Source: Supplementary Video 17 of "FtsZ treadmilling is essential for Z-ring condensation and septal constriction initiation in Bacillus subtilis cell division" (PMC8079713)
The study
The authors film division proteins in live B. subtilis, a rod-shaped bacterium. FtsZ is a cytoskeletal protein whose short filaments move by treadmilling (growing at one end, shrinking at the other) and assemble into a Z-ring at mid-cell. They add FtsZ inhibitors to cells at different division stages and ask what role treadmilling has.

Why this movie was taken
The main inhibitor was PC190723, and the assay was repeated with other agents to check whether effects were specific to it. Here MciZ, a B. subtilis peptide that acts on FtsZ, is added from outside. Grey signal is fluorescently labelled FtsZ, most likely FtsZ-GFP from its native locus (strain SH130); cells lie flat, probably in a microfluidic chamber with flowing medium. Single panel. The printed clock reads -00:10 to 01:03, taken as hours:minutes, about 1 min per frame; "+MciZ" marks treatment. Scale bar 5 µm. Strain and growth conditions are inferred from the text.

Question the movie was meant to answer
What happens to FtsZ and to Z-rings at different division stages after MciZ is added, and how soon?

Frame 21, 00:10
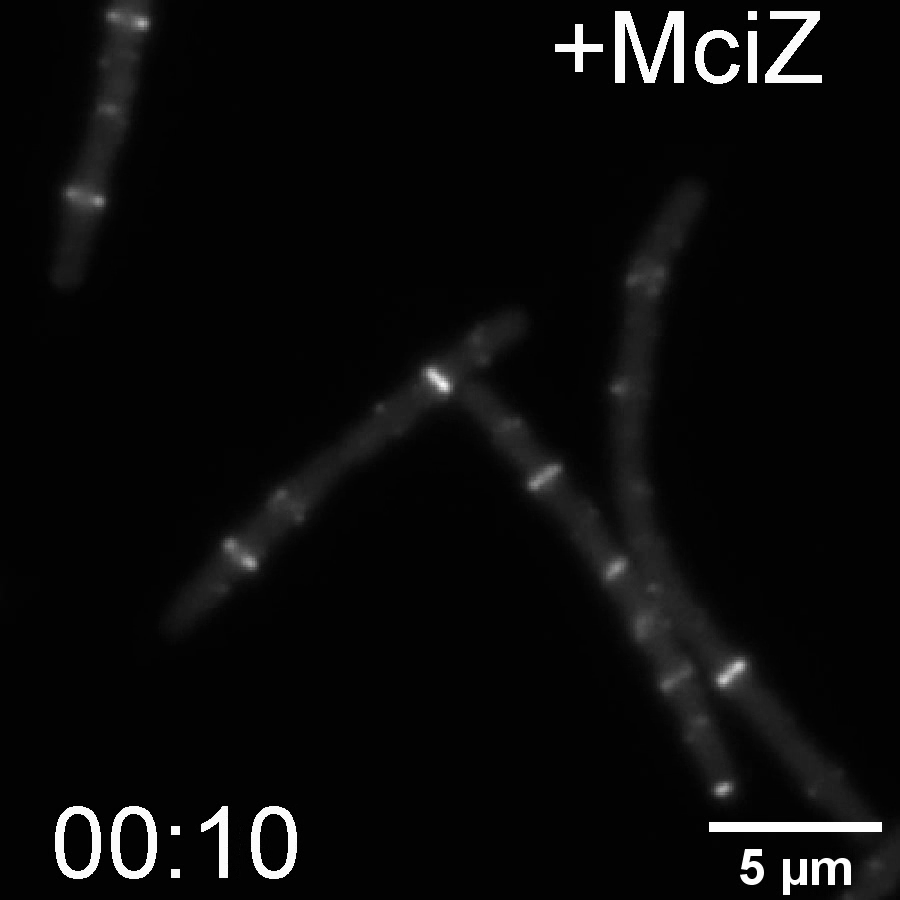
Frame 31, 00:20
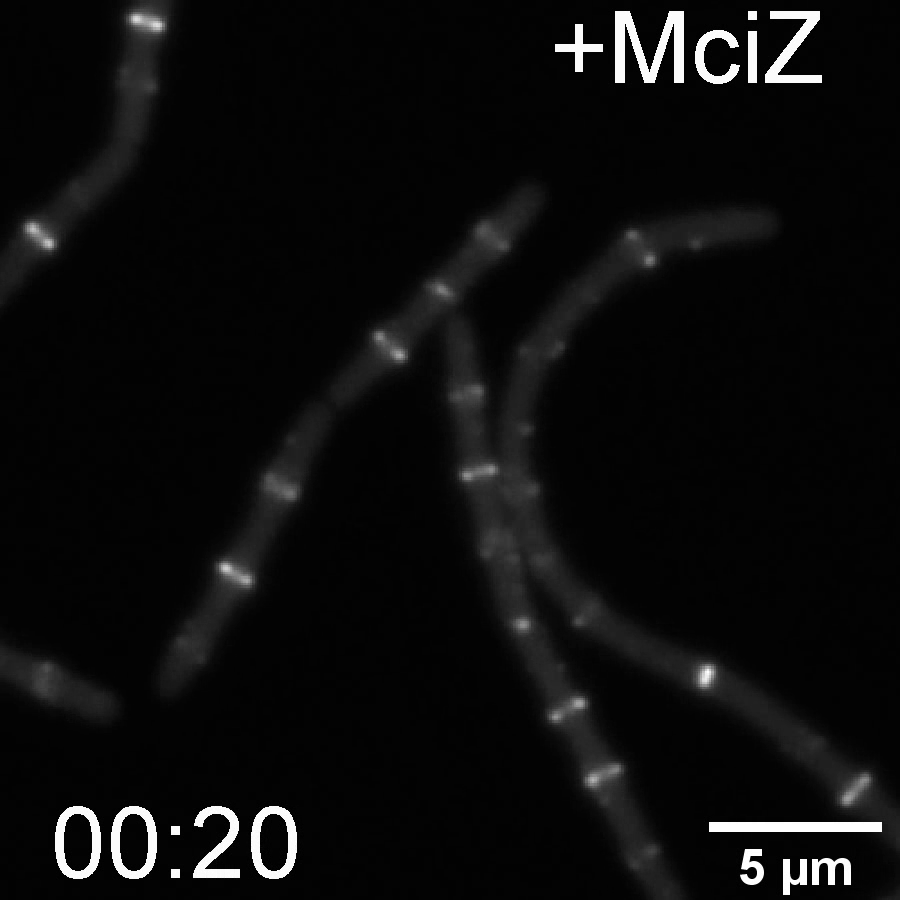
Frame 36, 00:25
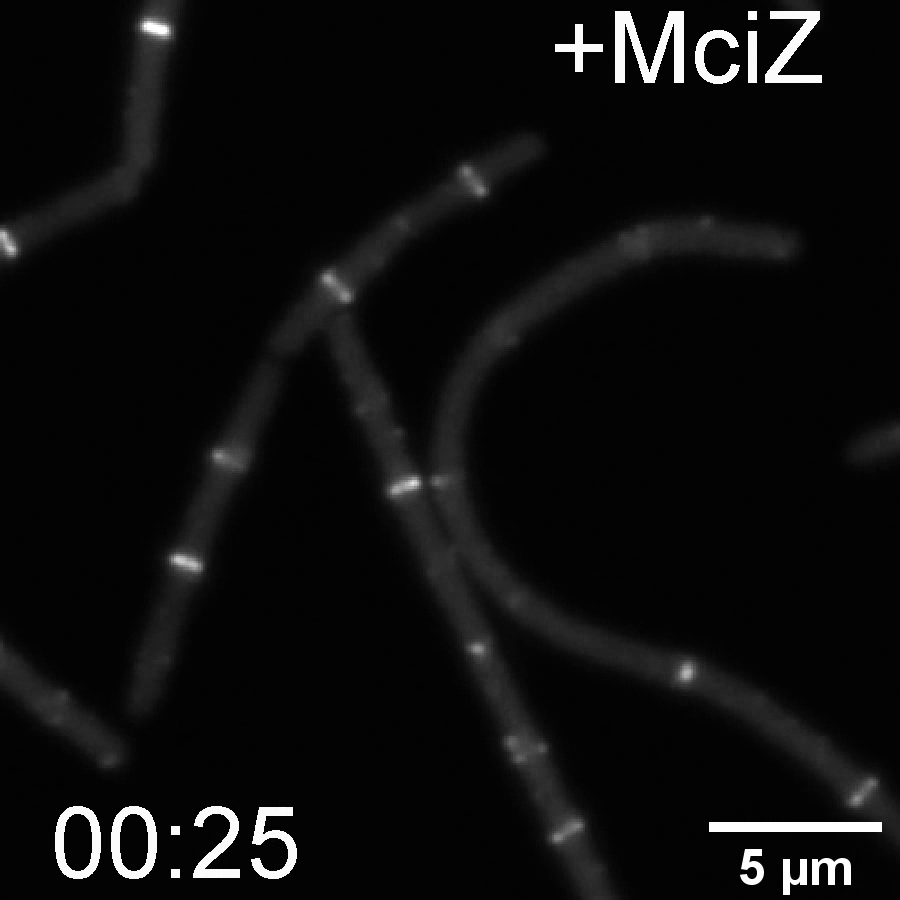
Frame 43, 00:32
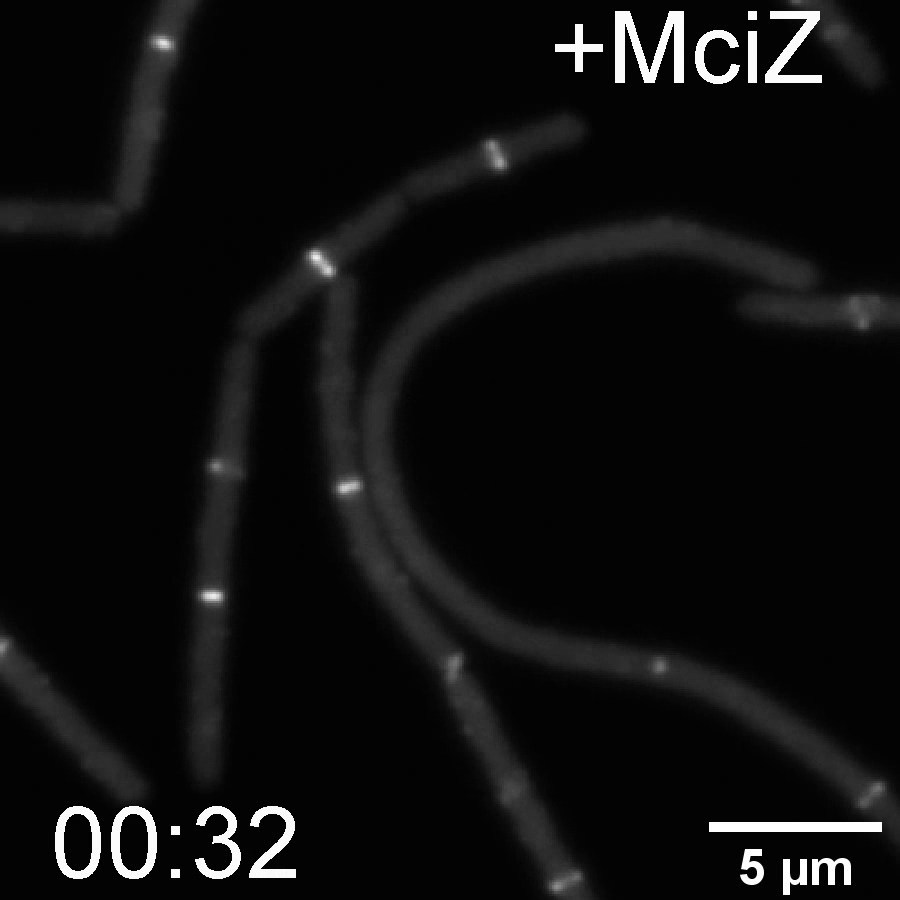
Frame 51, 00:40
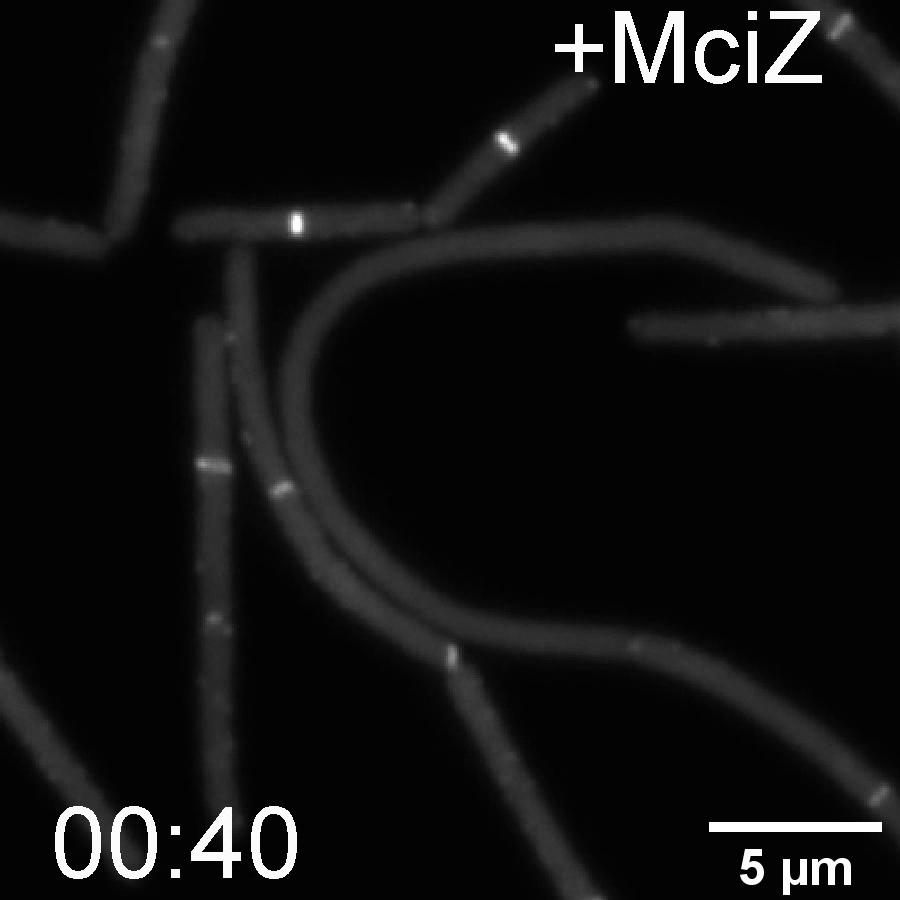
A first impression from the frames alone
Two rings in one daughter mature in turn: the weak ring stays patchy until its neighbour closes, then fills in despite MciZ. Seen: from about 00:06 this daughter holds two FtsZ bands roughly 2 to 3 µm apart. The lower becomes sharp and narrows (00:20 to 00:35); the upper stays patchy and dims around 00:32. As the lower empties (about 00:36 to 00:42), the upper spreads across the cell and brightens (00:37 to 00:45), although weak bands in other cells have gone. Established: rings draw subunits from a shared pool. Inference: the stronger ring may hold back its neighbour, and its release may raise free FtsZ enough to outrun MciZ for a while. That would make the stage effect partly a competition effect: a ring's fate depends on what else in that cell uses FtsZ, as well as on how mature it is. An unseen septum between the two sites would block the exchange.

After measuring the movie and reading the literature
A waning division ring recovers as neighbour closes
In one bacterium treated with a division-blocking peptide, a half-dissolved division ring filled back in while the ring beside it closed, but five other measured dim bands beside closing rings did not, so release by a neighbour was not enough to explain it.

The deciding test, marking FtsZ in the closing ring and finding it in its neighbour, cannot be run on this movie. What follows is one ring pair in one cell, with comparisons.

Bacillus subtilis builds a new FtsZ ring for each generation while the old one closes. The first reader proposed that, under the inhibitor MciZ, a weak ring was held back by a stronger neighbour and rescued when that neighbour let go.

The late event is real. From 00:33 to 00:46 the lower ring lost signal (-1.96 ± 0.20 units/min) while the upper gained (+1.13 ± 0.21) and widened from a one-sided patch (0.43 µm) to a full band (0.95 µm).

The account of what came before is wrong. The upper ring already spanned the cell at 00:22-00:24, as bright as it later became, then dimmed in step with the lower ring for nine minutes (rho +0.88). Earlier, both rose together. Their summed signal fell from 95 to about 40. This gives no support for one ring holding the other down.

Position suggests a simpler account: the upper ring sits where the next generation's ring belongs. The same chain had just handed over from an old ring to flanking ones, and one of one untreated division measured in Video 1 does the same. Two of two other next-generation rings here also brightened under MciZ with no closing ring beside them in their compartment.

Release by a neighbour was not sufficient. Of six bands measured beside closing rings after drug, only this one filled in: one of three under MciZ, none of three under PC58. Most failures were dimmer, and PC58 is another drug, so a contribution is not excluded.

Two results count against my reading too. The other maturing rings showed no dip, and this ring's recovery began when its neighbour was losing FtsZ fastest. Nor does ring maturity alone sort survivors: two full-width bands, one under each drug, were lost.

The source paper calls MciZ too slow to interpret, and its reviewer-only figure shows about half of nascent rings still constricting. Neither discusses neighbouring rings. Handover and competition between rings are already described in B. subtilis (PMC7078482; PMC7858058).

Conclusion, inferred: ordinary handover and maturation continuing under slow, partial inhibition (about 65%). What is left is one unexplained recovery in one cell.

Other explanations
1. L's release of FtsZ raises the free pool and lifts U above the MciZ threshold (the reader's reading). About 20% as the main cause.
For: timing at 00:33-00:35; recycling is established in B. subtilis (PMC7078482).
Against: of bands measured beside closing rings after drug, 1 of 6 filled in (U). The failures: (a) the sibling site in the lower half beside the same ring L, foci excess up to 12.2 at 00:22, fading to about 2-8; (b) C4 beside C3, 17 at 00:21, 7.6 at 00:31, 0-4 afterwards while C3 emptied; (c) three PC58 bands (A 10.9 to about 8-14 without spanning the cell, finally a spot; B about 20 to 3; C 13 to 5). The loop cell's bands beside C6 also failed, by eye only. PC58 is a different drug and most failed bands were dimmer than U, so these cases rule out sufficiency, not contribution.

2. L suppresses U before closing. About 10%.
Against: they rise together and fall together until 00:33. For a similar idea elsewhere: C4 faded while C3 rose, 1 pair. A shared MciZ effect could hide weak competition.

3. Turnover of a metastable ring, or rotation and focus of a patchy ring. About 20% for the 00:24-00:33 dip; unlikely for the sustained rise.
For: one-minute changes have an SD of about 5 units.
Against: the trend is several standard errors from zero in one metric and over three in another, and the ring visibly spans the cell.

4. Display or haze artefact. Under 5%.

5. Hidden septum between U and L. No dark gap seen, but no membrane dye, so not excluded. L's own septum probably isolates the compartments late in the rise, at an unknown minute.

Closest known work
Nearest: PMC7078482 (Yu et al. 2020, mBio; opened at relevant passages). B. subtilis microfluidic time-lapse: disassembly of the old ring, left at the new pole, coincides with maturation of the next medial ring as subunits are redistributed; in minD mutants multiple rings compete for new FtsZ. Same: handover and competition. Left as new: one ring, under MciZ, that regressed and then recovered.

PMC7858058 (Yu et al. 2021, mBio; opened at relevant passages). FtsZ moves from the cytokinetic ring to the next site; without Noc, filaments migrate there directly. Same: old ring feeds next site. Differs: genotype, no drug in the passages read.

PMC8079713 (source; opened at relevant passages). Same movie; single rings only.

PMC5045927 (Araújo-Bazán et al. 2016; opened at MciZ passages). External MciZ inhibits division and Z-ring localisation; cells imaged after 3 h. Differs: no minute-scale ring pairs in the passages read.

PMC2844427 (MinCDJ promotes divisome disassembly; listing only, not opened).

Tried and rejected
- First automatic tracker drifted; replaced by hand anchors plus local refinement, checked by overlay.
- Tracks of C1, C2 and C4 in a check were off-centre before 00:33 and re-centred abruptly, which could have faked the C1/C2 rise. Re-measured with anchored tracks: the rise survives but is smaller. Some C2 frames are still slightly off-centre.
- An earlier statement that C4 was gone by 00:30 was wrong: it is visible at 00:31 (7.6) and lost afterwards.
- C3 values after 00:36 in a check are off target; a check values are used for its loss.
- Maturity as the sole decider was dropped: C4 and PC58 neighbour B count against it.
- The width estimator in a check fails when cells touch (U after 00:46; C1 and C2 before 00:33); not used for any claim.
- Haze differences across L were not read as sealed compartments, because a neighbouring cell contaminates the upper side.
- Lower-half length in a check is truncated near the frame edge after about 00:32, so late values are approximate.
- Increment and lag tests found nothing; one-minute noise would hide small transfers, so this is not proof of no exchange.

